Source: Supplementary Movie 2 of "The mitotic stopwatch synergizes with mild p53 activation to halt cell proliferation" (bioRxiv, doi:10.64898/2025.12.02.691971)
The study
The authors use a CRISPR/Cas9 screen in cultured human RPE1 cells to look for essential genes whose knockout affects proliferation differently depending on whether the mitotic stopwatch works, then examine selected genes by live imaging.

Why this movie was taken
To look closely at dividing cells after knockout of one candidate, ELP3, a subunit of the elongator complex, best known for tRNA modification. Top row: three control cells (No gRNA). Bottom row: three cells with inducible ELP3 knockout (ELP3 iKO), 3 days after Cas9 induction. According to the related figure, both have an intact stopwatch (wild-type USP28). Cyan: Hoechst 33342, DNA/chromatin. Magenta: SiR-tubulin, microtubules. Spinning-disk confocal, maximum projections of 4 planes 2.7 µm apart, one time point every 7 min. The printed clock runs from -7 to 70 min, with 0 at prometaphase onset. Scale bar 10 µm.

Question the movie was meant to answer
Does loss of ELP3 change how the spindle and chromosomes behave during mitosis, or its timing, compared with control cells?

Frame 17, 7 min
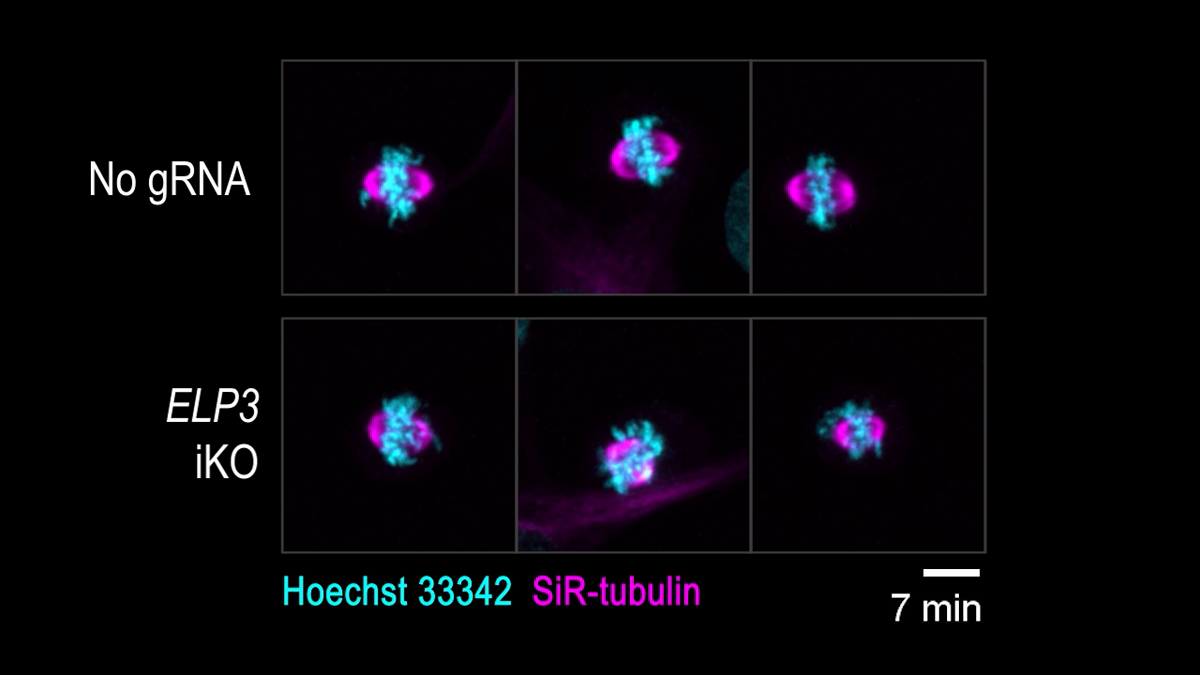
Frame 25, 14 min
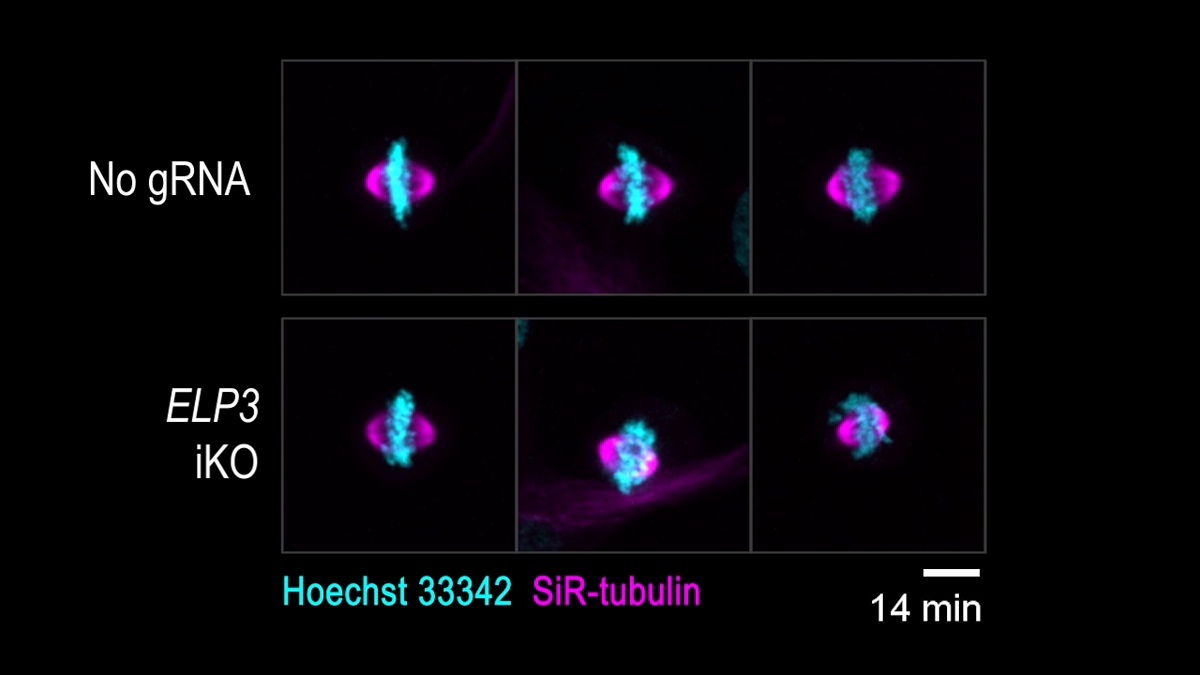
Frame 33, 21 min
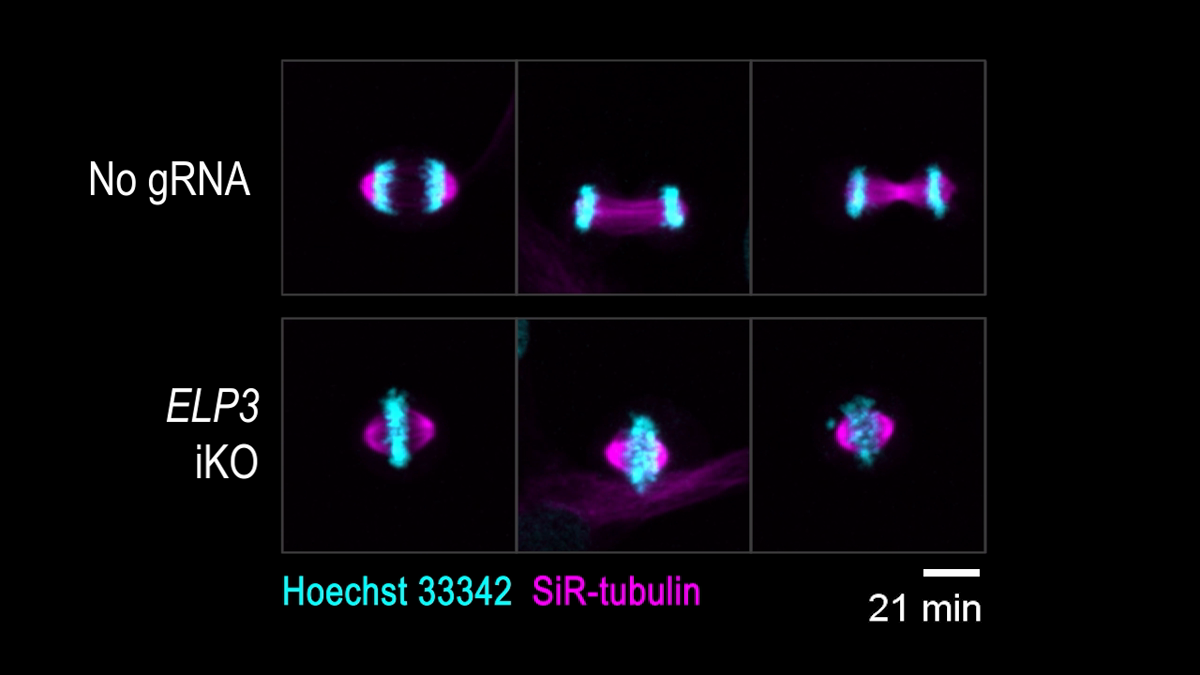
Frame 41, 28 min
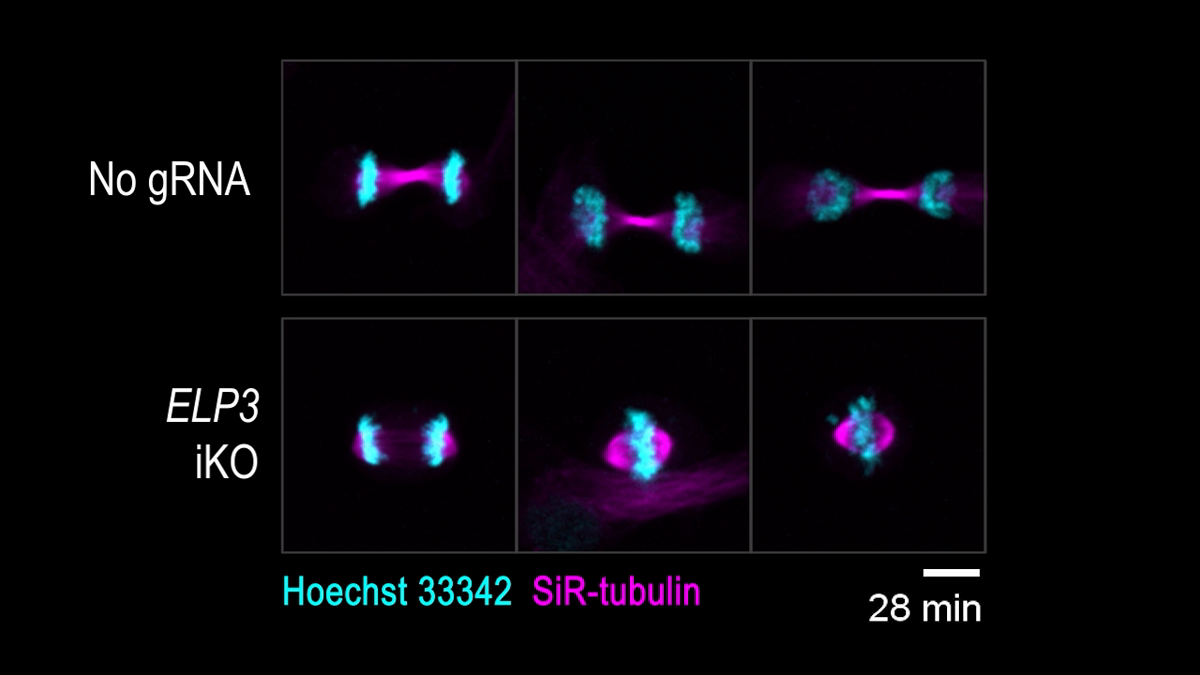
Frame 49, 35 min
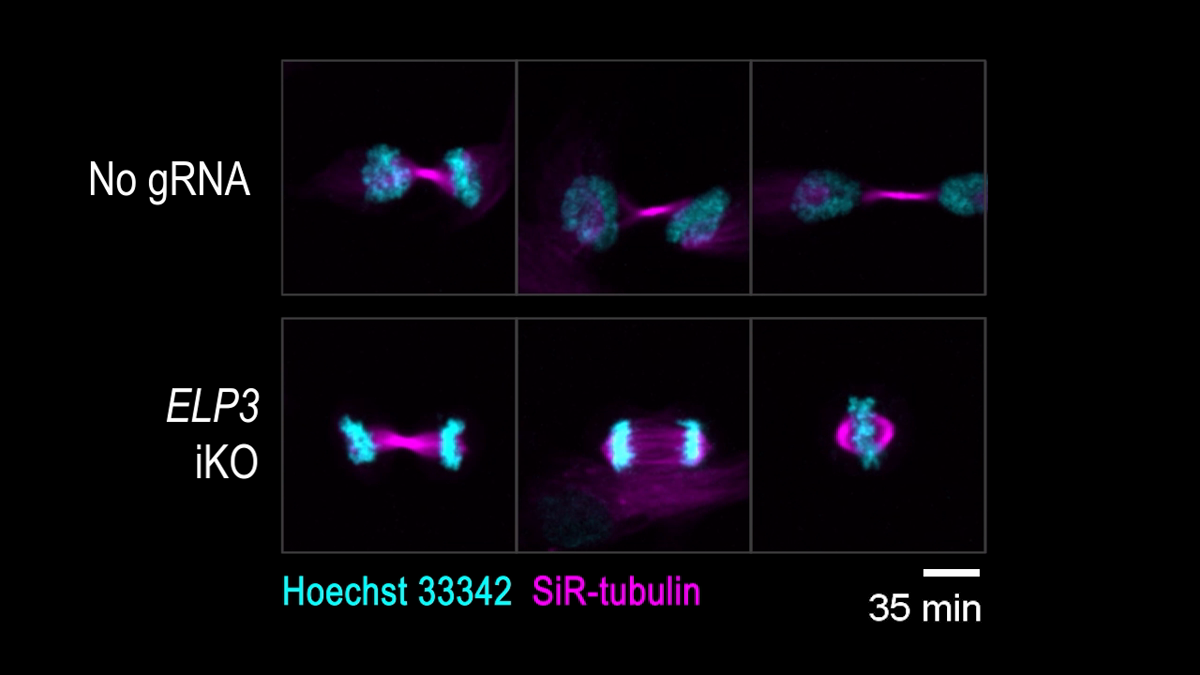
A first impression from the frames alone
The delay may split into a variable congression phase and a short plate hold shared by all three knockout cells. Seen: the knockout cells first show a plate at about 14, 21-28 and 35 min. Each still has a plate one frame later, then enters anaphase in the next interval (21-28, 28-35 and 42-49 min). Most spread between cells therefore arises before alignment, while the wait after alignment looks short and similar. Two of three controls go from plate or near-plate to anaphase within one interval. Established: congression depends on spindle forces and attachment, while the wait after alignment depends on checkpoint silencing and APC/C. Inference: ELP3 loss could act at two steps, for example poor microtubule capture plus slow checkpoint silencing or cyclin B loss. The 7-min sampling makes the hold marginal.

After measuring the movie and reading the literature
Two of three knockout cells align chromosomes late
In two of three cells lacking ELP3 the chromosomes lined up at 28 and 35 minutes, against 7 to 14 minutes in three control cells, and three cells filmed every 7 minutes are too few to tell whether the wait after lining up is also longer.

The movie cannot decide whether ELP3 loss delays mitosis at one step or two. The tests that would decide it, imaging every minute or faster with kinetochore and checkpoint markers in many cells, cannot be run here. The test that could be run, a permutation over three cells against three, does not make the pre-alignment delay significant at any plate definition (p 0.10-0.35).

What is seen is narrower. Anaphase comes later in 3 of 3 knockout cells (first anaphase frames 28, 35, 49 min) than in 3 of 3 controls (all 21). A tight plate forms at 28 and 35 min in 2 of 3 knockouts, against 7-14 min in controls. The slowest knockout keeps a DNA body off its plate until 28 min and has a short spindle; the other two spindles are of control length. The remaining knockout aligns at 14 min, as two controls do, and its one-frame delay falls at the plate. Sampling phase may explain it: it is still a ring at clock zero, when controls are further on.

The plate hold is ambiguous. With a tight plate it lasts 1, 1 and 2 frames in controls and 2, 1 and 2 in knockouts. Control 3 holds its plate for two frames, and its hold interval overlaps all three knockouts'. Yet the mean hold is longer in knockouts at all 10 plate definitions tried, by 2.3 to 11.7 min, and at the two loosest it exceeds the pre-plate part (p=0.05, the smallest possible). Those loose cuts count the slowest cell as metaphase while DNA is off its plate, but the paper's own classifier is also loose. The pre-plate part is larger at the other 8 cuts.

In Movie 1 the same measure finds long plates in 3 of 3 MAD2L1BP knockouts and none in 3 of 3 PLK4 knockouts, so it can see either delay; controls there hold a plate for 1-2 five-minute frames. No other movie has ELP3 knockout cells.

The preprint's text reports slow spindle assembly and alignment, while its legend for this movie says prolonged metaphase. It plots only total duration for ELP3, about 30 against 20 min. Dependence on where the plate begins could reconcile the two wordings (inference). I put mainly-slow-alignment at about 60% for these cells and an added longer hold at about 25%.

Mechanism is untested. Elongator's microtubule polymerase activity (PMC11876699) and misalignment in Elp1-deficient oocytes (PMC6906334) make slow alignment plausible. The finding is essentially in the source paper; what is added is an unresolved split of six cells.

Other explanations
1. Two steps, slow congression plus a longer wait after alignment (the first reader; partly the legend's 'prolonged metaphase'): about 25%. For: hold difference positive at all 10 cuts, p=0.05 at two; K1's delay lies at the plate; K3's hold exceeds C1's and C2's. Against: C3's hold overlaps all three knockouts'; K2's hold is control-length; difference only 2.3 min at 1.22-1.25 µm.
2. Sampling phase (contributes to any reading): clock zero is the first prometaphase frame, up to 7 min after breakdown. K1 and K2 are rings at 0 min (aspect ratio 1.07, 1.03); C1-C3 are 1.42, 1.66, 1.79, K3 is 1.49. It could account for K1's 7-min lag and part of K2's, not K3's. One constant 10-12 min wait would give one or two plate frames by chance (simulation).
3. Projection: K2's spindle lies tilted at 7-21 min and its tubulin mask includes a neighbour; a tilted plate looks thick. Alignment could be 7 min or more earlier, which would move delay into the hold. About 15% for that cell; not testable in a projection.
4. Selection of displayed cells: estimated onsets average 31.8 min, near the population mean of about 30 v 20 min (read by eye from Fig. 3b, USP28Δ cells). Total delay is therefore not a selection effect, but the split between phases could be.
5. p53-linked mild lengthening: MDM2 inhibition raises the share of mitoses >=30 min. Possible, untested for ELP3; ELP3 also prolongs mitosis in USP28Δ cells, which does not exclude p53.
6. Duplicate-frame artefact: repeats are slow playback only; excluded.

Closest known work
Nearest: the source preprint (opened), which already states slow alignment and prolonged metaphase after ELP3 knockout. What is left as new is only a per-cell split of this one movie, not statistically resolved.
PMC6906334 (opened, passages): Elp1-deficient mouse oocytes have disorganised spindles, misaligned chromosomes and impaired kinetochore-microtubule attachment. Same complex and step; differs in meiosis, subunit and species, and the passages read give no timing split.
PMC11876699 (opened, passages): Elongator is a microtubule polymerase selective for polyglutamylated tubulin; its depletion lowers spindle polyglutamylation in fly S2 and mouse NIH/3T3 cells. A possible mechanism; no mitotic timing in the passages read.
PMC5577222 (opened, passages): DRG1 depletion in HeLa slows spindle formation and delays prophase to anaphase. Similar phenotype, different gene.
The 2022 Elongator central-spindle paper cited by the preprint was not found and not read. Nine searches of the open literature showed no ELP3 prometaphase/metaphase split in human cells; this is not proof that none exists.

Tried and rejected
DNA spread along the tubulin axis was replaced by the DNA minor axis because K2's tubulin mask includes a neighbouring cell. A first run stopped on a control cell's late frames and was rerun. A single cut was rejected for a sweep of 10 cuts, 1.1-1.72 µm; no cut was chosen blind. Back-extrapolating anaphase onset at 0.9, 1.5 and 2.0 µm/min changed the estimates by up to about 3 min and not the overlap. Withdrawn from my earlier draft: that the knockouts 'divide normally' after alignment, that alignment took 'two to four times longer', and that the two-step reading is 'not supported'; the data leave it open. Lead only: URM1 knockout, a tRNA wobble-uridine thiolation factor (established knowledge), does not prolong mitosis in Fig. 3b; this weakly separates ELP3's effect from that modification, but knockout efficiency is unknown.

